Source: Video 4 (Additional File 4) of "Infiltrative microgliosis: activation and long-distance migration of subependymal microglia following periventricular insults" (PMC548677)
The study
The authors damage the lining of the brain ventricles (ependyma) in adult C57BL/6 mice by injecting substances into the cerebrospinal fluid, and use histology and time-lapse confocal imaging of live brain slices to study the microglia lying just beneath that lining.

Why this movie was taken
It is the control for a movie of mice given HIV-1 tat protein. Here deactivated tat was injected into the left lateral ventricle; the tat slices were taken 24 h after injection, and the same is presumed here. The live slice was stained with fluorescent IB4 lectin (shown red), which labels microglia and also blood vessel endothelial cells. The printed label v3v marks the ventral third ventricle. Single panel; each frame is a 2D projection of 6 confocal images 8 µm apart, taken every 90 s; 31 frames, so about 45 min if no time points were dropped. No clock is printed. 20× original magnification; field 700 × 700 µm.

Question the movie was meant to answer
How do IB4-labelled cells near the ventricle look and behave over time after injection of deactivated tat?

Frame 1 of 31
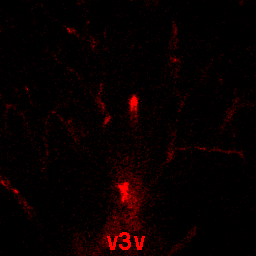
The third ventricle holds cerebrospinal fluid behind a single layer of ciliated ependymal cells, with microglia and capillaries in the tissue just beneath. Resting microglia normally keep small somata in place while their fine branches sample the surroundings. When tissue is damaged, they can retract those branches, round up, migrate and engulf debris. IB4 binds galactose-containing sugars on microglia and endothelium, so shape and behaviour must tell the two apart. Deactivated tat controls for the injection and for the presence of protein, so the movie asks whether these alone mobilise the cells, presumably about a day later.

At the start, the tissue around the ventricle holds mainly what look like blood vessels. Most IB4 marks thin, sometimes branching lines with long courses. One, about 190 µm long, runs laterally and already meets a second that descends beside the ventricle, which is the geometry of a capillary branch or bend, though two vessels crossing at different depths would look similar. No crowd of rounded, strongly labelled cells lines the ventricle. Two intense midline bodies stand out, one in the diffuse ventricular signal and one dorsal to it. Each is several tens of micrometres long, too large for a single microglial soma, so they may be cell clusters, vessel pieces or lectin-binding debris. Fine microglial branches would be hard to resolve here, and one frame cannot show motility.

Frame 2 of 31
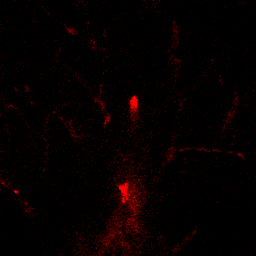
The labelled cells stay put over this first step, nominally 90 s, while IB4 signal weakens almost everywhere at once, typically by about a quarter. The intense midline bodies, the vessel-like segments and the diffuse ventral signal all dim together. Bleaching or a small change in depth explains that better than many cells responding within one step. Both midline bodies keep their general shapes and move only about 1-2 µm, and the long lateral segment shifts ventrally by about 2 µm, as a slightly settling slice would carry them. No rounded cell leaves or joins the ventricular border. Activated microglia in other slices crawl at roughly a micrometre or so per minute, so one step is too short to rule out slow migration.

With the printed label gone, the diffuse IB4 signal separates ventrally into two bands flanking a narrow dark cleft. The cleft is probably the slit-like lumen and the bands its walls, so the signal I called ventricular may come largely from the lining or adjacent tissue, though lectin trapped on cut surfaces could also contribute.

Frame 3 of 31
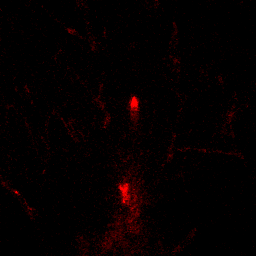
The labelled cells again hold their places, and nothing rounds up, detaches or crawls along the ventricular border. The general dimming continues, with labelled areas typically losing about another fifth of their brightness in one step. The ventral midline body stays anchored, but its top looks slightly notched and its surround fainter. A cluster of cells could rearrange this way, but the body is also losing signal along with the long lateral segment and most other vessels, so fading and image noise explain the small change in outline better.

The far lateral vessel-like structure dorsal to the long segment looks more clearly forked now. Its second limb already carried faint label at the start, so this is probably not new growth. Small shifts of the slice through planes 8 µm apart could make one limb stand out while others fade.

The segments that persist keep their courses through the tissue, which fits capillaries better than roaming microglia. The cleft between the two ventral bands is less distinct now, so my reading of it as the lumen remains tentative.

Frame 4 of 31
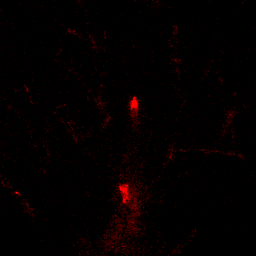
The labelled cells remain settled about 4.5 min (nominal) into the recording, with none crawling away or gathering at the ventricular border. Both midline bodies and the bright spot on the far lateral vessel-like segment shift about 1-3 µm, all with a ventral component. Cells migrating independently would not move in step, so the slice itself probably shifted.

The ventral body's notch partly fills while the dorsal body's base becomes indented. These small changes come as IB4 signal keeps falling across the tissue, so fading and changing depth sampling explain them better than cells remodelling.

The long lateral segment still meets the short segment running beside the ventricle, as it has since the start, and both are dimmer. A join that stays in one place suits a capillary branch or bend, although two vessels crossing at different depths could look the same in projection. Fine microglial branches remain unresolved, so their surveillance cannot be judged.

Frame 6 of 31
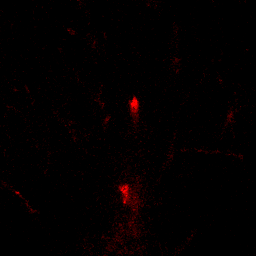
The labelled cells stay quiet through a nominal 7.5 min. Both intense midline bodies hold position to within a few micrometres, and no cell rounds up or migrates along the ventricular border. The ventral body looks dimmer and more granular, but the diffuse signal around it and most vessels fade as well, many to less than half their starting brightness. Bleaching or changing focus explains this better than cells breaking apart.

The line running beside the ventricle, past the medial end of the long lateral segment, is fainter but still follows the course it had at the start, as does the lateral segment itself. Damage-directed microglial processes in mouse cortex advance at roughly 1.6-2.6 µm per minute (PMC6513965), so extending processes should have added about 12-20 µm over this recording. No such lengthening is seen, which suits established capillaries.

The join between the two lines thins to a speckled gap in this frame. With so little signal left there, the gap is probably noise, and it says little about whether the vessels branch or merely cross.

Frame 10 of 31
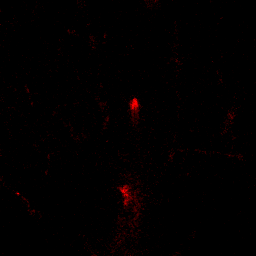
The labelled cells still show no mobilisation at a nominal 13.5 min. Both midline bodies and the bright spot on the far lateral vessel shift by only about 1-4 µm, all ventrally, as a slightly moving slice would carry them. The long lateral segment moves about 2 µm in the same direction, which strengthens that reading. A cell crawling steadily at 1 µm per minute would have covered about 6 µm over this interval, so sustained migration of these bodies at that rate now looks unlikely. Dim microglia elsewhere could still move unseen.

The ventral body's outline fluctuates without progressive spreading or fragmentation. Its weaker signal, along with fainter ventral tissue and several vessels, fits bleaching or changing focus better than local cell loss.

The long lateral segment still runs to the short one beside the ventricle, at the same place as at the start, while the signal between them flickers from one time point to the next. Such fixed geometry suits a capillary bend or branch better than wandering microglial processes, though overlap at different depths remains possible.

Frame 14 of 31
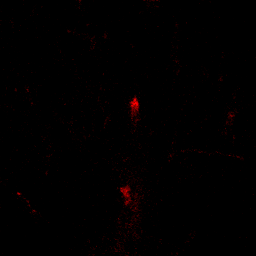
The tissue beside the ventricle remains quiet at a nominal 19.5 min: no labelled cell crawls, rounds up or gathers along the border. Since frame 6 the dorsal body has moved about 1 µm and the ventral body about 5 µm, while the lateral vessel shifted about 3 µm in the same ventral direction. Steady crawling at 1 µm per minute would have carried them about 12 µm, so anchored cells, vessel pieces or trapped lectin riding on a settling slice fit better than migrating microglia.

The diffuse ventral signal and many faint vessel-like segments have dimmed, while the compact ventral body keeps its wedge-like shape and stands out more clearly. Loss of weak signal across separate regions points to bleaching or a focus change, not local cell death. It also makes dim microglia harder to follow.

The long lateral segment keeps its course. Its medial join looks broken in this frame, but it is bridged in neighbouring ones, so the gap is probably noise in a weak signal. The join still cannot tell a branch from a crossing. So far, deactivated tat is accompanied by no visible mobilisation, although fine process surveillance is still below what these images resolve.

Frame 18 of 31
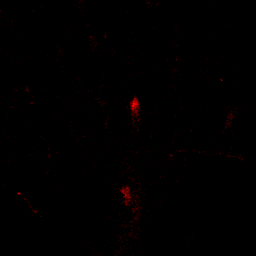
The labelled tissue remains quiet at a nominal 25.5 min: no cell rounds up, crawls or gathers along the ventricular border. Since frame 6 the midline bodies have moved about 2 and 5 µm, whereas steady crawling at 1 µm per minute would have carried them about 18 µm. They are probably anchored cells, vessel pieces or trapped lectin.

A compact spot dorsolateral to the ventricle looks brighter than at frame 14, but IB4 has marked that site since the start and its brightness jumps up and down from frame to frame, so nothing suggests a cell arriving. The long lateral segment meets the short one at the same bend as before, as a continuous capillary would, without proving it.

The diffuse ventral signal fades further while the dorsal body and the far lateral vessel's spot stay bright. Bleaching or focus drift still fits, with weak signal falling below visibility first, so quiet behaviour can be judged only for the brightest structures, not for dim microglia or their fine processes.

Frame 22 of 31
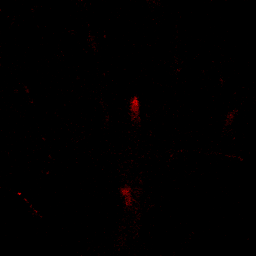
The tissue beside the ventricle stays quiet to a nominal 31.5 min: no labelled cell crawls, rounds up or gathers at the border. Since frame 6 the dorsal body has moved about 2 µm and the ventral body about 7 µm, where steady crawling at 1 µm per minute would have carried them about 24 µm. The lateral vessel has shifted about 4 µm the same way as the ventral body, so slice settling probably accounts for much of this.

The long lateral segment is patchy in this frame, weakest towards its middle, while both ends hold their places. Gaps nearly as deep have opened and closed along it before, so noise in a fading capillary explains this better than a retracting microglial process, which would normally shorten from its tip.

The far lateral vessel keeps its beads. Along it IB4 stays about as bright as earlier, although the long lateral segment, once similar in brightness, has lost most of its signal. Uniform bleaching would not treat two vessels so differently, so uneven focus or slight slice tilt probably contributes.

The compact dorsolateral spot is dim again at the same site, more likely a fixed piece of vessel flickering near the limit of detection than a newly arrived cell.

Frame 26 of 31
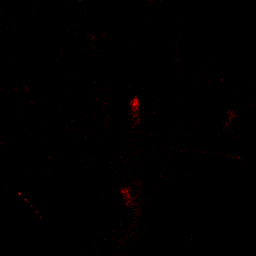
The tissue beside the ventricle is still quiet at a nominal 37.5 min, with no labelled cell crawling, rounding up or collecting at the border. Since frame 6 the midline bodies have moved about 3 and 7-8 µm, although steady crawling at 1 µm per minute would have carried them about 30 µm. The ventral body looks grainier, but its outline flickers without spreading, so there is no sign that it is breaking up.

The long lateral segment, patchy along its middle at frame 22, was filled in again within about two steps of that, on the same course, and it is now weak at its medial bend instead. Gaps that move about so quickly look like noise in a faint, fixed capillary, not a process retracting and growing back. They carry no evidence of cell behaviour.

The beads along the far lateral vessel keep a spacing of about 20 µm. That argues against cells travelling along it, but it could mark lectin on a stationary wall or a sloping vessel cut by planes 8 µm apart. Fine microglial surveillance remains unresolved.

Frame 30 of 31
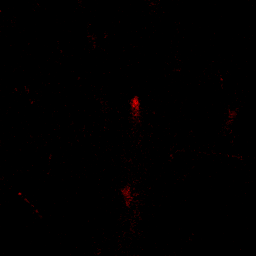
The tissue beside the ventricle stays settled at a nominal 43.5 min: no labelled cell has rounded up, crawled or gathered along the border, although far less of the IB4 signal is visible than at the start. Since frame 6 the midline bodies have moved about 3 and 8 µm, where steady crawling at 1 µm per minute would have carried them about 36 µm. The ventral body looks more wedge-like again, so its graininess at frame 26 was fluctuation rather than early breakup.

The medial bend of the long lateral segment, weak at frame 26, is back by the next frame and hooks ventrally where it always has. A return that fast at an unchanged site is flicker in a faint capillary, not a microglial process regrowing, though crossing vessels remain possible.

Deactivated tat and the injection are therefore accompanied by no visible mobilisation here, and neither is slicing. This holds for the brighter labelled structures; dim microglia and fine process surveillance were never resolved, so it does not show that microglia were inactive.

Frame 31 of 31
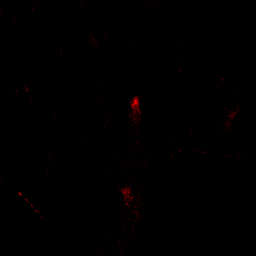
The labelled tissue stays quiet to the last frame, nominally 45 min: no cell rounds up, crawls or gathers at the ventricular border, and both midline bodies hold their sites. The ventral body looks notched again and the dorsal body's base grainier, both within the flicker seen throughout.

The far lateral vessel shows a nearly continuous row of beads at their earlier positions, while the long lateral segment keeps its course, with patchy signal toward its lateral end and at its medial bend. Changes this small from one frame to the next lie within the noise of such weak signal, so they say nothing about cells remodelling. The fixed courses are the firmer evidence, and they suit capillaries.

This control therefore gives a baseline of stationary labelled structures, against which active tat can be compared. It cannot show whether microglia moved in the presumed day before imaging, or whether dim cells and fine processes were active.

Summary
The third ventricle's ependymal lining separates cerebrospinal fluid from the microglia and capillaries beneath it. Microglia responding to damage can round up, migrate and engulf debris. In this control, none of that appears over a nominal 45 min. At the start, IB4 marks long, branching, probably vascular lines, diffuse tissue around the presumed ventricle and two intense midline bodies. From frame 1 to frame 31 the dorsal body shifts about 5 µm and the ventral body about 13 µm, mostly by 20 min (frame 14). The long lateral vessel moves about 9 µm ventrally over the same time, so a settling, slightly deforming slice explains this better than crawling.

The main change is loss of signal. Many vessels and the ventral tissue lose about half their brightness within the first 6 min and roughly 80% by 20 min. The far lateral vessel resolves into beads that stay bright, while its brightest spot slides about 10 µm along it. Since a vessel of similar starting brightness fades, bleaching alone is not enough; changing depth probably contributes. Brief gaps along the long lateral segment are noise on a fixed course.

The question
After deactivated tat, the visible IB4-labelled structures look mostly vessel-like and stay where they are. No rounded cells gather, crawl or engulf material beside the ventricle.

The companion active-tat movie, at the same scale and interval, shows what mobilisation looks like. There, well over a hundred compact, strongly labelled bodies crowd the tissue around the ventricle. Those that could be followed for about 15 min or more moved roughly 0.7 µm per minute (median net speed), and the fastest tenth above 1.8, while nearby vessels stayed put. Individual paths in that crowd are approximate. Motion at this scale should be visible in bright cells here, and it is absent.

The contrast fits active tat, rather than injection or slicing, mobilising the cells, but it is one slice of each. No individual microglia can be identified here with confidence, fine processes are unresolved, and the fading hides dim cells. The result is therefore no visible mobilisation, not proof of resting microglia, and the presumed day before imaging is unseen.

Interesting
1. Two midline bodies, about 240 µm apart, bind IB4 far more strongly than their surroundings. They could be vessel pieces, microglial clusters or trapped lectin; confidence in any one is low. Iba1 and CD31 staining after imaging, with IB4 blocked by free galactose, would separate these.

2. The far lateral vessel carries about five beads, roughly 20 µm apart. Lectin on a stationary wall could look like this, but planes 8 µm apart cutting a sloping vessel would also make regular beads, and changing depth would slide the bright spot along it. I favour sampling; perivascular cells are the alternative. Planes 1-2 µm apart should remove sampling beads but leave cells.

3. The ventral signal forms two bands beside a narrow cleft (frame 2). They may be galactose-rich ependymal surfaces or subependymal tissue, though trapped lectin is possible; confidence is low. An ependymal marker and galactose competition would test this, and varying laser exposure would test how much of the fading is bleaching.

